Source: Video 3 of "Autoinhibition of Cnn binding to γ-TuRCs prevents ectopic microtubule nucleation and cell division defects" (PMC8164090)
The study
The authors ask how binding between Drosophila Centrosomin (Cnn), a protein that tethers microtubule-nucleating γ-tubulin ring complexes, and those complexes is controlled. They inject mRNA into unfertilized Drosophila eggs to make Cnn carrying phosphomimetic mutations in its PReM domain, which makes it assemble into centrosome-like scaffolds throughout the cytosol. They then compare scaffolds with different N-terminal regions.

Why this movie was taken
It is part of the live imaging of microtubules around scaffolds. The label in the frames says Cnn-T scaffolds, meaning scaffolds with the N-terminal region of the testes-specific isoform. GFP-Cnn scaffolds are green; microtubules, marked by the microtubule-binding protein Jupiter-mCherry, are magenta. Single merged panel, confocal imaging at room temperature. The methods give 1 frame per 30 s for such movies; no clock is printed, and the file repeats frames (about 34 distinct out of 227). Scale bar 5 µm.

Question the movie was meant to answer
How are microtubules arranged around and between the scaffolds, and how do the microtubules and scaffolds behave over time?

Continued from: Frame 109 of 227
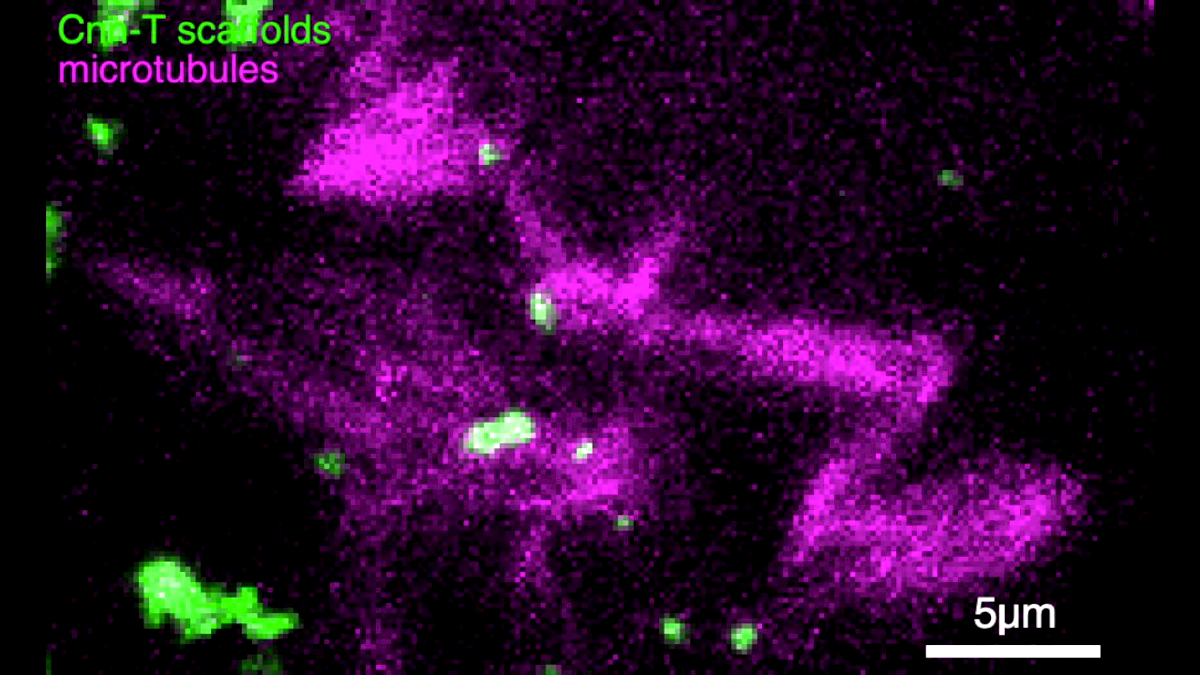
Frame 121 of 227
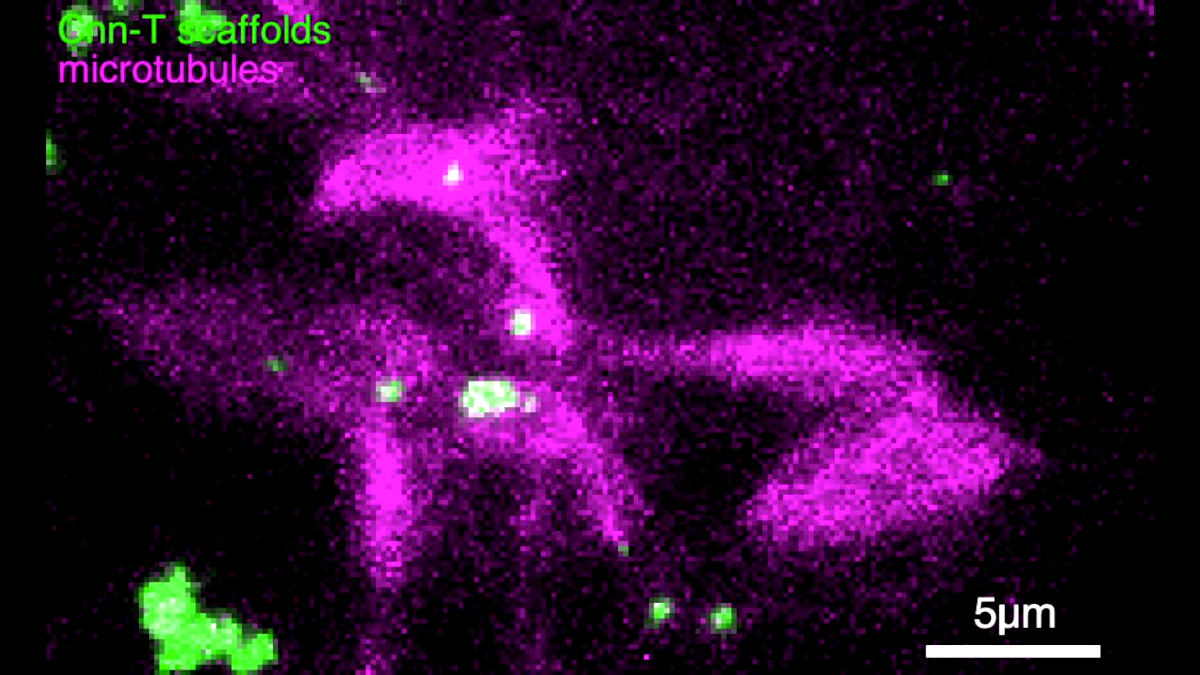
Cnn-T scaffolds now act as nodes in a linked microtubule network, and several gather toward the cluster within 30 s. A continuous curved Jupiter tract joins the scaffold at the fan, now embedded in it, to the isolated scaffold. Both move, by about 1.2 and 0.7 µm, yet stay about 4.7 µm apart, as expected if the bundle links them.

Around the cluster, a small scaffold probably moves about 2.6 µm inward and now caps a dense new tract nearly 5 µm long. Another comes almost against the compacted cluster body, with a tract running from there to a tiny scaffold. This could reflect motors or crosslinkers contracting the network, though flow remains possible. Ends seated on scaffolds fit γ-tubulin ring complexes tethered by Cnn-T, but capture would look similar.

The largest scaffold still has no array, and a hinged pair of bundles folds closer together with no visible scaffold at the bend, so microtubules can also focus without one in this section.

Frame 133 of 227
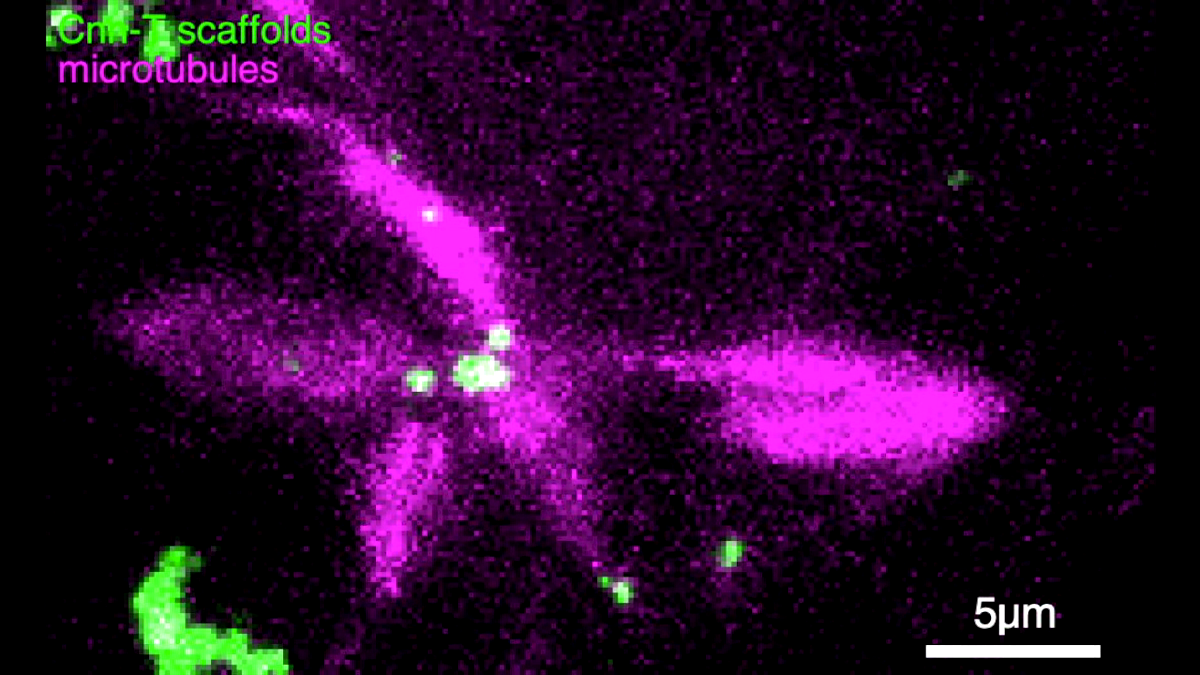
Cnn-T scaffolds and microtubules are drawing together into an aster-like array. The isolated scaffold closes on the cluster body from about 2.3 to 1.2 µm, and the small scaffold on its other side from about 2.9 to 1.8 µm. Arrival from different directions argues against uniform flow and favours microtubule-based pulling, probably by minus-end-directed motors focusing bundles as they do at spindle poles. About five Jupiter tracts now point toward this group, a shape expected if tethered γ-tubulin ring complexes hold minus ends there, though polarity is unknown and capture remains possible.

Attachment is uneven. The tract above straightens, with one scaffold embedded in it and another at its end, whereas the small scaffold has moved about 1 µm off the tract it capped, so that link was loose. The hinged bundles close into one tapered bundle without a visible scaffold, suggesting crosslinkers zip microtubules independently. The largest scaffold bends into a hook and still carries no array.

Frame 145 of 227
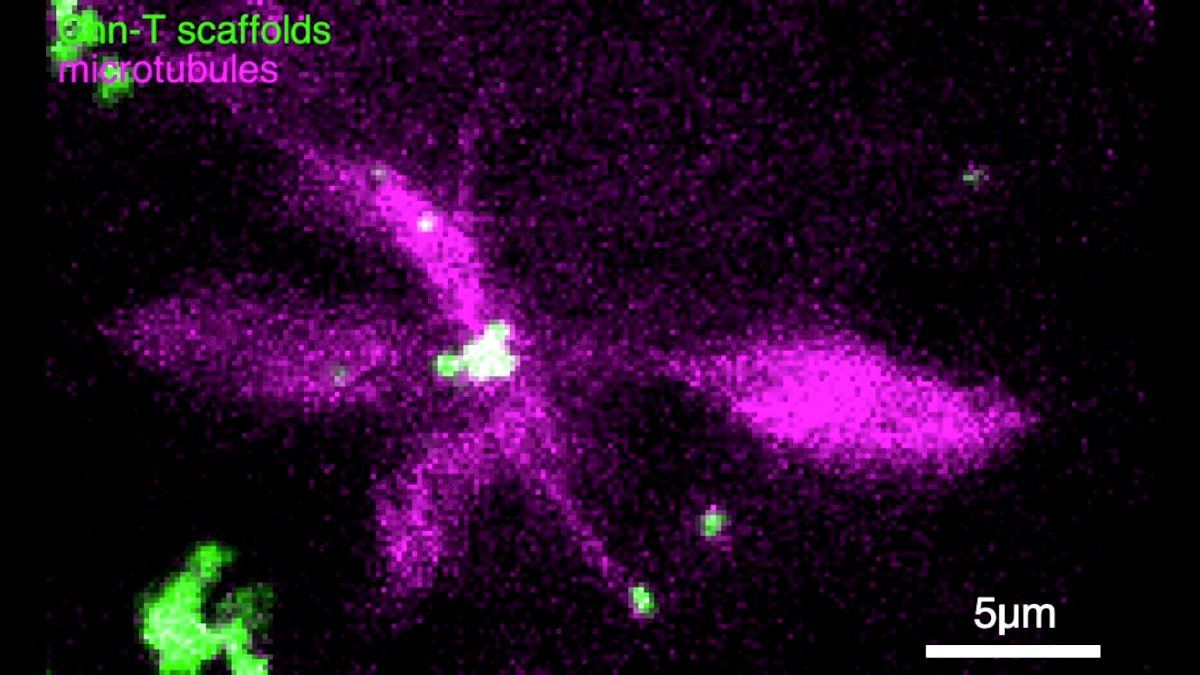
Cnn-T scaffolds and the microtubules around them draw into one tight focus, even as the microtubules begin to thin. The isolated scaffold now meets the cluster body, and the small scaffold on its other side closes from about 1.8 to 1.2 µm and touches it. Whether they have fused or merely adhere is unclear. A faint scaffold within the diffuse side tract moves about 1.4 µm toward the focus while the tract's far end stays put, which looks more like transport along microtubules, probably by a minus-end-directed motor such as dynein, than the whole array shrinking.

The lower tract that ended short of the group now curves in to meet the array just below it, fitting minus ends gathered there, although captured bundles would look the same. Contraction is not universal: the scaffold capping the thin lower tract moves about 0.7 µm outward yet stays attached, perhaps pushed by microtubule growth or sliding.

Jupiter in the cytoplasm around the cluster falls by about a fifth, while the scaffolds keep their Cnn signal, so net microtubule loss has probably started before the gathering ends. The hinged bundles are now one tapered, spindle-like bundle, supporting zipping by crosslinkers. The largest scaffold still has no array.

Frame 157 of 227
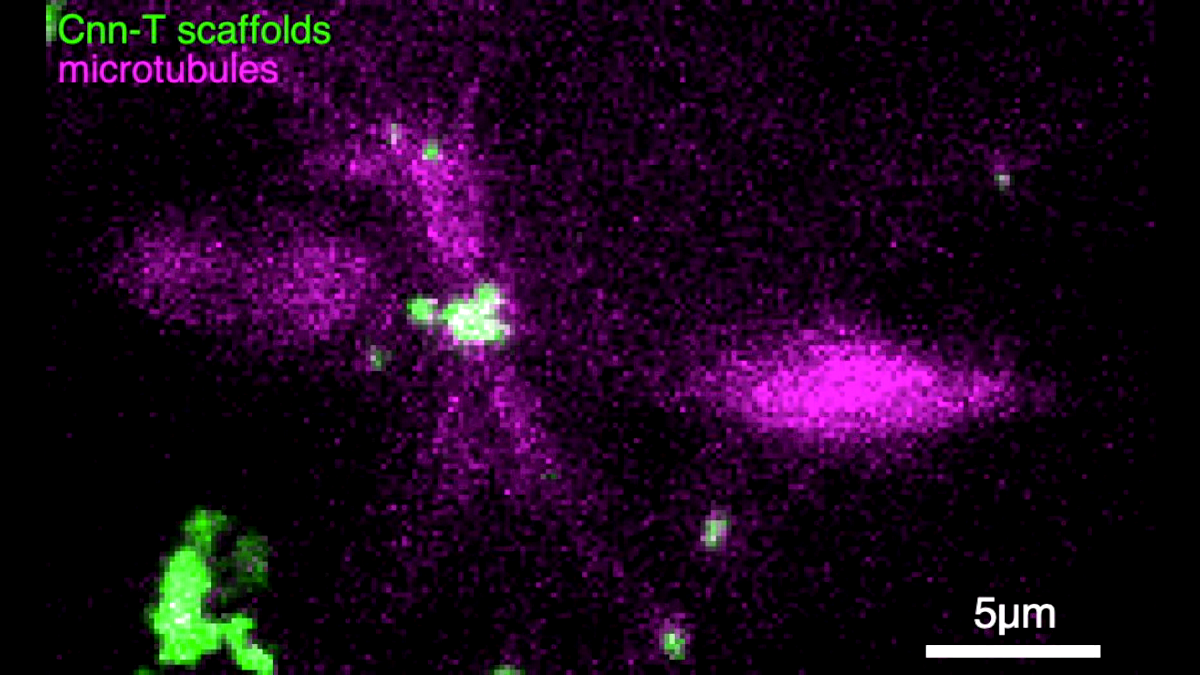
The array around the Cnn-T focus loosens, so the convergence was temporary. Jupiter dims further along the upper and lower tracts and the link toward the spindle-like bundle disappears, while the clustered scaffold stays bright and compact. Microtubules are probably depolymerizing or being released faster than they are replaced, though tracts tilting out of the section could contribute. The Cnn scaffold therefore outlasts the densest part of its array.

Scaffolds also stop moving uniformly inward. The side scaffold pulls back from about 1.2 to 1.5 µm from the cluster body, so it adhered rather than fused. The scaffold at the lower tract's end moves about 1.5 µm outward with no clear tract reaching it, which suggests detachment and weakens my idea of pushing. The faint scaffold does continue inward, now outside the side tract, so transport along that tract is less certain.

The spindle-like bundle narrows but persists without a visible scaffold, consistent with crosslinkers stabilizing it. The largest scaffold still has no array.

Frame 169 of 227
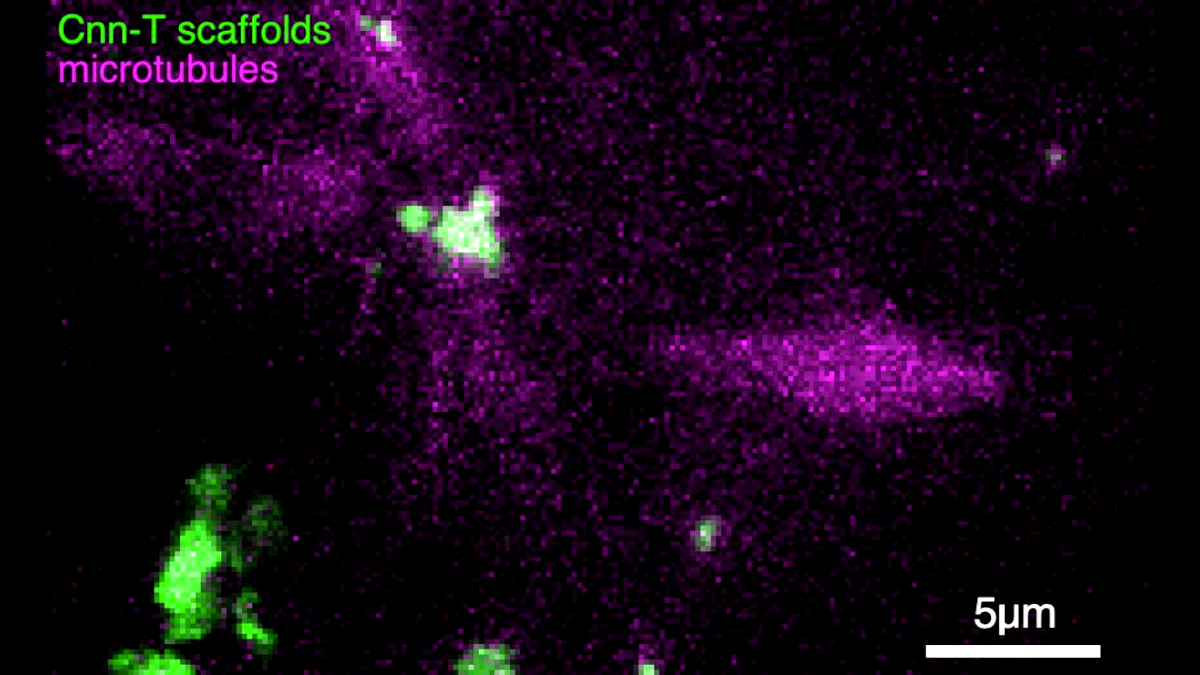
Microtubule loss is now widespread. Jupiter fades along the tracts around the cluster and also in the spindle-like bundle, which has no visible scaffold. A decline at both suggests the cytoplasm is shifting toward depolymerization, rather than the scaffolds alone releasing microtubules, though tilt or a focus change could contribute. My earlier idea that crosslinkers stabilize that bundle now looks less secure.

The Cnn-T cluster and its side scaffold travel about 2.5 µm together, keeping their 1.6 µm spacing, and the faint scaffold follows almost identically. Shared motion fits flow carrying a loosely linked group rather than continued inward pulling. The paired scaffolds above move over 3 µm along with the upper tract, whose end now lies farther from the cluster, so its attachment there was probably lost. The spindle-like bundle shifts less than 1 µm, indicating strongly uneven flow.

The cluster stays bright and becomes three-lobed, again showing that the Cnn scaffold does not need a dense microtubule array to persist. The largest scaffold still has no array.

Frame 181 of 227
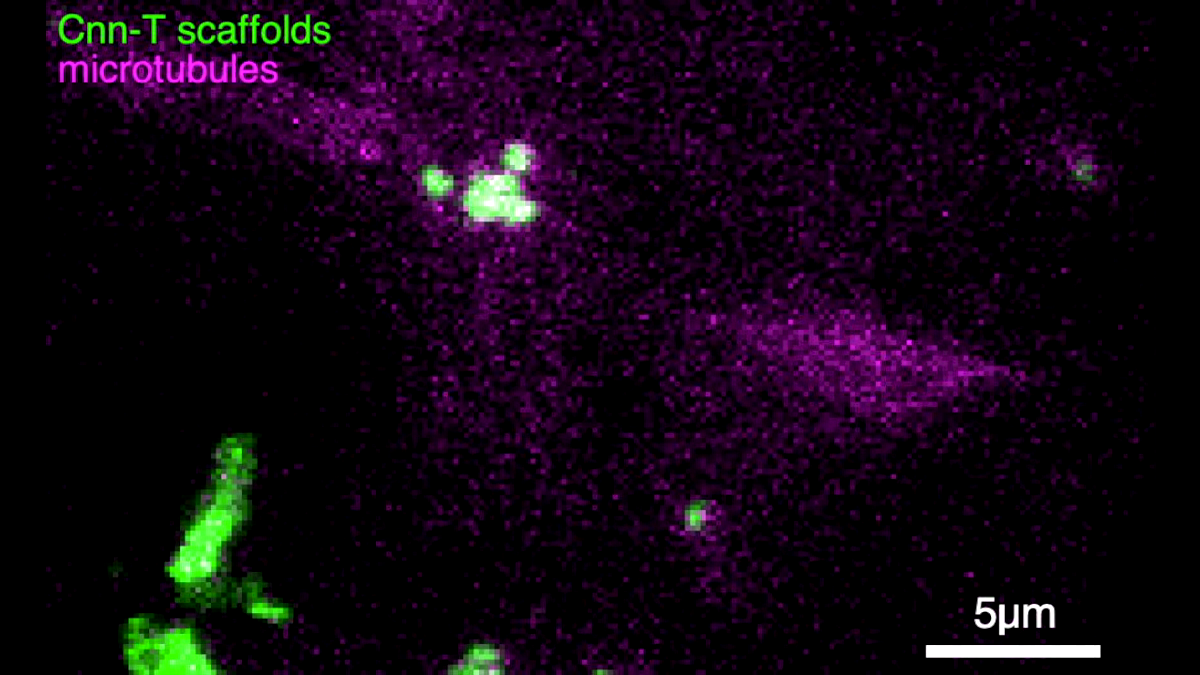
Microtubule loss continues, and as the array thins the Cnn-T cluster loosens into its component scaffolds. The upper lobe rounds up and moves from about 1.0 to 1.4 µm from the cluster body, leaving at most a narrow contact, while the lower lobe stays broadly joined. At least part of the "three-lobed" cluster was therefore probably adhered scaffolds rather than one fused mass, though rotation could also expose the gap. The body and side scaffold travel together by about 1.2 µm, while the isolated scaffold beyond the spindle-like bundle moves in a different direction, again fitting uneven flow.

Jupiter fades further below the cluster and in the spindle-like bundle, whose near end recedes by roughly 1 µm, consistent with continued depolymerization. Loss is not complete: the side tract moves with the cluster and still points to the side scaffold, and faint signal flanks two isolated scaffolds, so some attachments may survive.

The largest scaffold straightens into a rod about 4 µm long, supporting a deformable Cnn network, yet it still has no array.

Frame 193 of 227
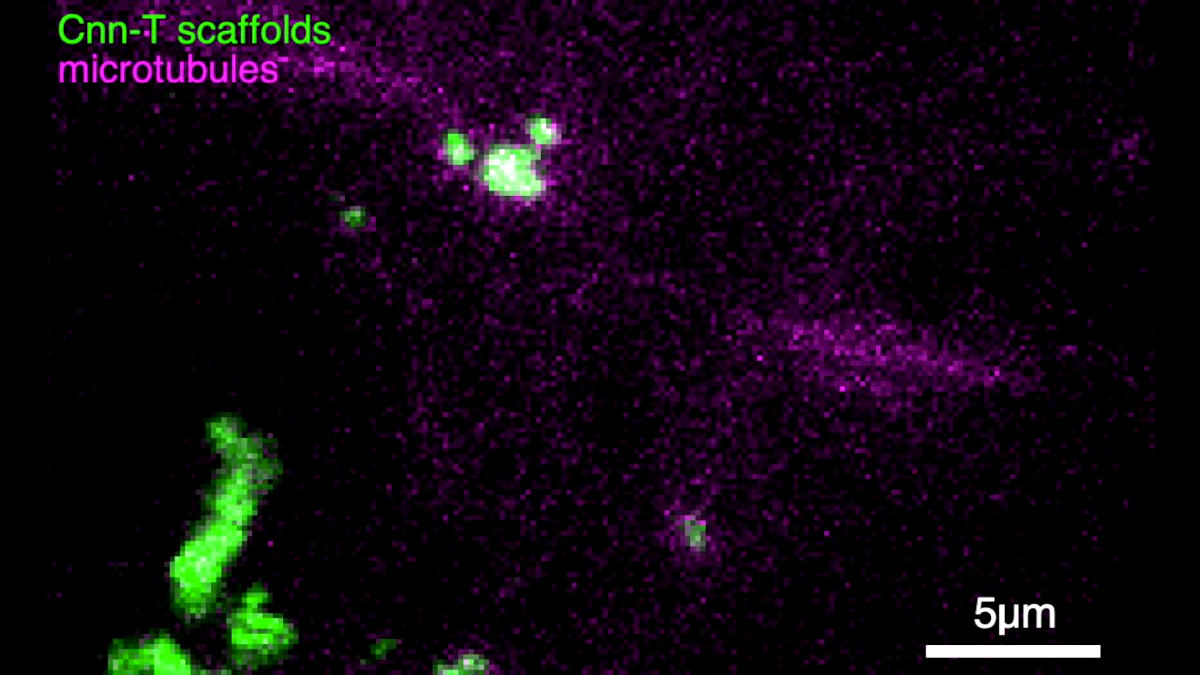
Microtubule loss continues, but some Jupiter stays close to the Cnn-T scaffolds as the long tracts thin. The tract below the cluster is now only haze, and the spindle-like bundle is dimmer and narrower, again consistent with depolymerization, although focus may contribute. A faint Jupiter halo still surrounds the cluster and the isolated scaffold beyond the bundle, and signal overlaps their Cnn. Short or newly nucleated microtubules held by tethered γ-tubulin ring complexes could look like this. The side tract shifts with the cluster and keeps a thin extension toward the side scaffold, so that attachment probably survives.

The cluster body, upper lobe and side scaffold move together by about 1 µm, holding their spacing. The upper lobe's separation has therefore stalled, and residual microtubules, weak adhesion or shared flow could each keep the group together.

The largest scaffold's tip hooks again, and it still has no array, unlike the smaller cluster nearby.

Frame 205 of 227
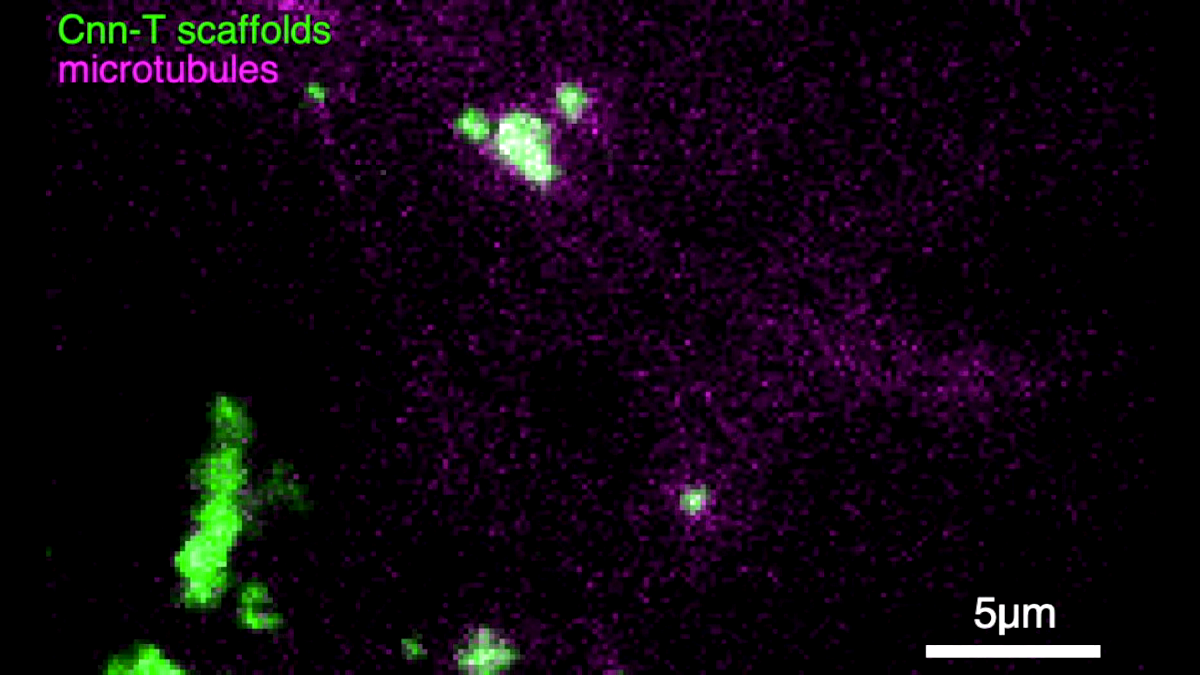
Long microtubules are now almost gone, leaving Jupiter mainly on and around certain Cnn-T scaffolds. The spindle-like bundle has spread into weak haze, and the side tract no longer reaches the side scaffold, so my claim that its attachment survives no longer holds. Depolymerization or unbundling fits best, though focus may contribute.

Jupiter still overlaps the cluster and the isolated scaffold, whose halo persists through a move of about 0.9 µm. A scaffold entering from below shows similar overlap. Short microtubules held by tethered γ-tubulin ring complexes could explain this, but so could Jupiter or tubulin retained in the scaffold. The bright largest scaffold shows little overlap, which argues against simple bleed-through of GFP.

The upper lobe resumes separating, from about 1.5 to 1.9 µm from the cluster body, as expected for weak adhesion, while the side scaffold stays close. The largest scaffold straightens again, flexible but cohesive, and still without an array.

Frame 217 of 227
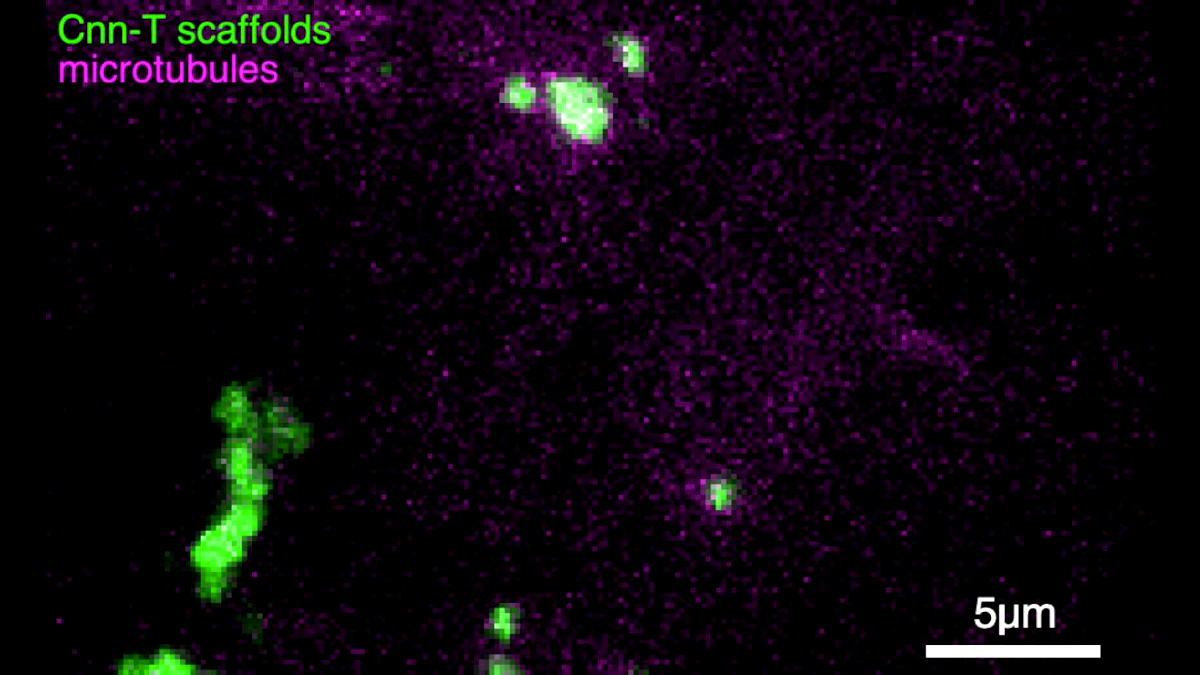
The egg is back to a state with few long microtubules, while the Cnn-T scaffolds persist and drift. The spindle-like bundle's haze has shrunk to one short, faint Jupiter streak, consistent with continued depolymerization, though focus may contribute. A weak halo still follows the cluster as it moves nearly 2 µm, with a little signal between the body and side scaffold, and the isolated scaffold keeps a fainter one. Short microtubules held by tethered γ-tubulin ring complexes, or retained Jupiter or tubulin, remain possible.

The three cluster members travel in the same direction, more than twice as far as the isolated scaffold, so uneven flow still dominates. Their spacing widens only slightly, to about 2.1 µm for the upper lobe and 1.8 µm for the side scaffold. The body's tapered lower lobe is now part of a compact oval; merging or rotation could explain this.

The largest scaffold bends, and the dim strand beside it now meets its upper end. It still has no array, so scaffold size does not predict microtubule organization here.

